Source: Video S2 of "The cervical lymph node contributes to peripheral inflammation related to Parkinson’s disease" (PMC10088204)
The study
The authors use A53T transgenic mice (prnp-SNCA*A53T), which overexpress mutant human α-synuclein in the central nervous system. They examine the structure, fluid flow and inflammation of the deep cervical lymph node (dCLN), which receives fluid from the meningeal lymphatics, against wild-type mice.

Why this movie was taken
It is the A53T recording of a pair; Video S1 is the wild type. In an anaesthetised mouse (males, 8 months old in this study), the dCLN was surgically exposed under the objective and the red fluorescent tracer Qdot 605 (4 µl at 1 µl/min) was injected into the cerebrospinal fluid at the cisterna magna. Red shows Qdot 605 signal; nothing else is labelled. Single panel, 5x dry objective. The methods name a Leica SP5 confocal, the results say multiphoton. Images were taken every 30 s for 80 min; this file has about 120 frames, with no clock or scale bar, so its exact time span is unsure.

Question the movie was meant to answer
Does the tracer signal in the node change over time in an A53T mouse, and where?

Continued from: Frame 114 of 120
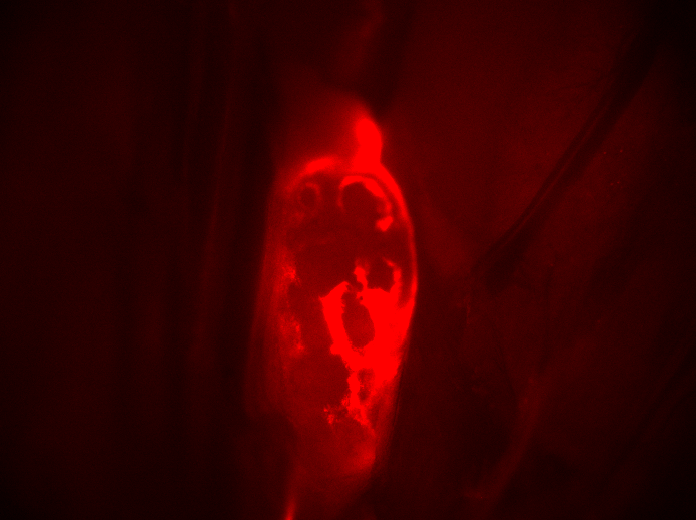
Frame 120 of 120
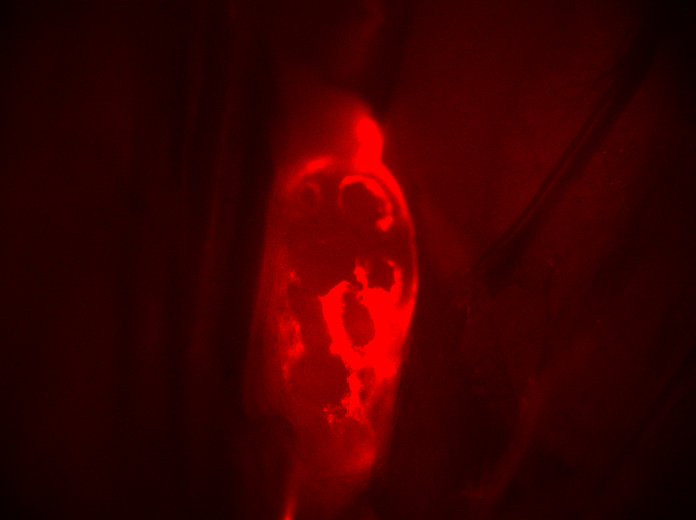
The node ends the recording with Qdot 605 still in its sinuses but less near the entry pole, while the far-flank strip is the clearest place where signal keeps rising. The speckled strip beside the loop gains brightness gradually from about frame 115 and reaches farther toward the opposite pole, while the cluster nearer the entry pole shrinks to a few spots and the polar band and upper first-flank rim dim. Lymph is probably moving tracer along this flank, with some particles lodging on reticulum or in macrophages. Small movements near frame 118 and possible slow tilt mean a change of depth may contribute. The faint arc beside the central region persists without clear change.

The loop still surrounds its dark island, and the lymphocyte-packed regions still exclude particles. Overall, tracer entered at one pole, filled the first flank and mid-node sinuses, reached the far shoulder, then shifted slowly along the far flank as the entry-side sinuses emptied in part. The clipped area of the entry pool has roughly halved since about frame 52. Where the lost tracer went is not visible, because no efferent outflow is identifiable. Clipping hides changes in the brightest sinuses, and any A53T effect requires comparison with wild type.

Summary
The deep cervical node receives brain-derived lymph, which enters beneath the capsule and runs through sinuses around lymphocyte-packed tissue that excludes particles. Times assume 30 s per frame and are uncertain. At frame 1 the node showed no clear filling. Qdot 605 probably began collecting at one pole by frames 5 to 12 (about 2 to 6 min), clipped there from frame 19 and spread along the first flank by frame 24 (about 12 min). By frame 26 (about 13 min) it had passed mid-node and begun to outline a loop around a dark island, which was thick by frame 37. From about frame 41 it crossed the pole, reaching the far shoulder by frame 45 and forming a distinct patch there by frame 56 (about 28 min).

From about frame 66 (33 min) gross filling slowed, but tracer kept redistributing. Entry-side signal declined: the clipped area of the entry pool roughly halved between frames 52 and 120, and the upper first flank and far shoulder dimmed. Meanwhile the bright zone crept along the far flank toward the opposite pole, and a strip beside the loop strengthened from frame 108 to 120 (about 54 to 60 min). These changes continue through frames in which the node lies still and outside tissue keeps its brightness and sharpness. Onward transport is therefore the likelier cause, with rolling or refocusing adding to it.

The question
Yes: tracer signal in this A53T node rises strongly, then shifts and partly falls near the entry pole. Frames 1, 12, 24 and 37 show the rise, from the entry pole along the first flank to mid-node. Frames 45 to 66 show spread to the far shoulder. Comparing frames 71, 97, 106 and 120, when the node is in the same position, shows entry-side loss and far-flank gain. The large central region and dark islands stay mostly unfilled.

The movie answers where tracer arrives clearly, but how its amount changes only partly. Clipping hides changes in the brightest sinuses, and brief displacements at frames 51, 70, 86, 105 and 113, plus longer ones near frames 73 to 80 and 98 to 104, mimic gain or loss. Some local loss is likely, but clearance from the whole node and efferent outflow are not shown.

In the wild-type recording, a beaded afferent vessel lights at frame 6, the node is bright end to end within about five further frames, and its bright area falls from about frame 35, partly through movement. The A53T node shows no such vessel and fills more slowly in frames. The two files may differ in frame interval, node orientation and focal depth, and there is one animal of each, so this pair is only suggestive of delayed flow in A53T.

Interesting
1. The bright zone on the far flank moves steadily from shoulder toward mid-node (frames 55 to 120), its trailing side emptying late, by roughly a tenth of the node's length. Slow sinus transport with partial trapping could cause this. I think transport is likely, but slow tilt of one pole remains possible. Repeat with z-stacks and unsaturated exposure, and label sinus macrophages.

2. Dark islands, especially the one inside the loop, exclude tracer to the end. They are probably follicles, lobules or medullary cords bordered by sinuses. I am fairly confident they are real compartments, because they keep their shapes as the node moves, but not of their identity. Stain sections for B cells, T cells and LYVE-1, and compare a small soluble tracer.

3. A thin dark line repeatedly separates two tracer-filled spaces along the first flank (frames 71, 87 and 106). This could be a vessel over the capsule above the subcapsular sinus, or two sinuses. Two spaces are likely; their identity is a guess. Image z-stacks with collagen second-harmonic signal and a lymphatic endothelial reporter.

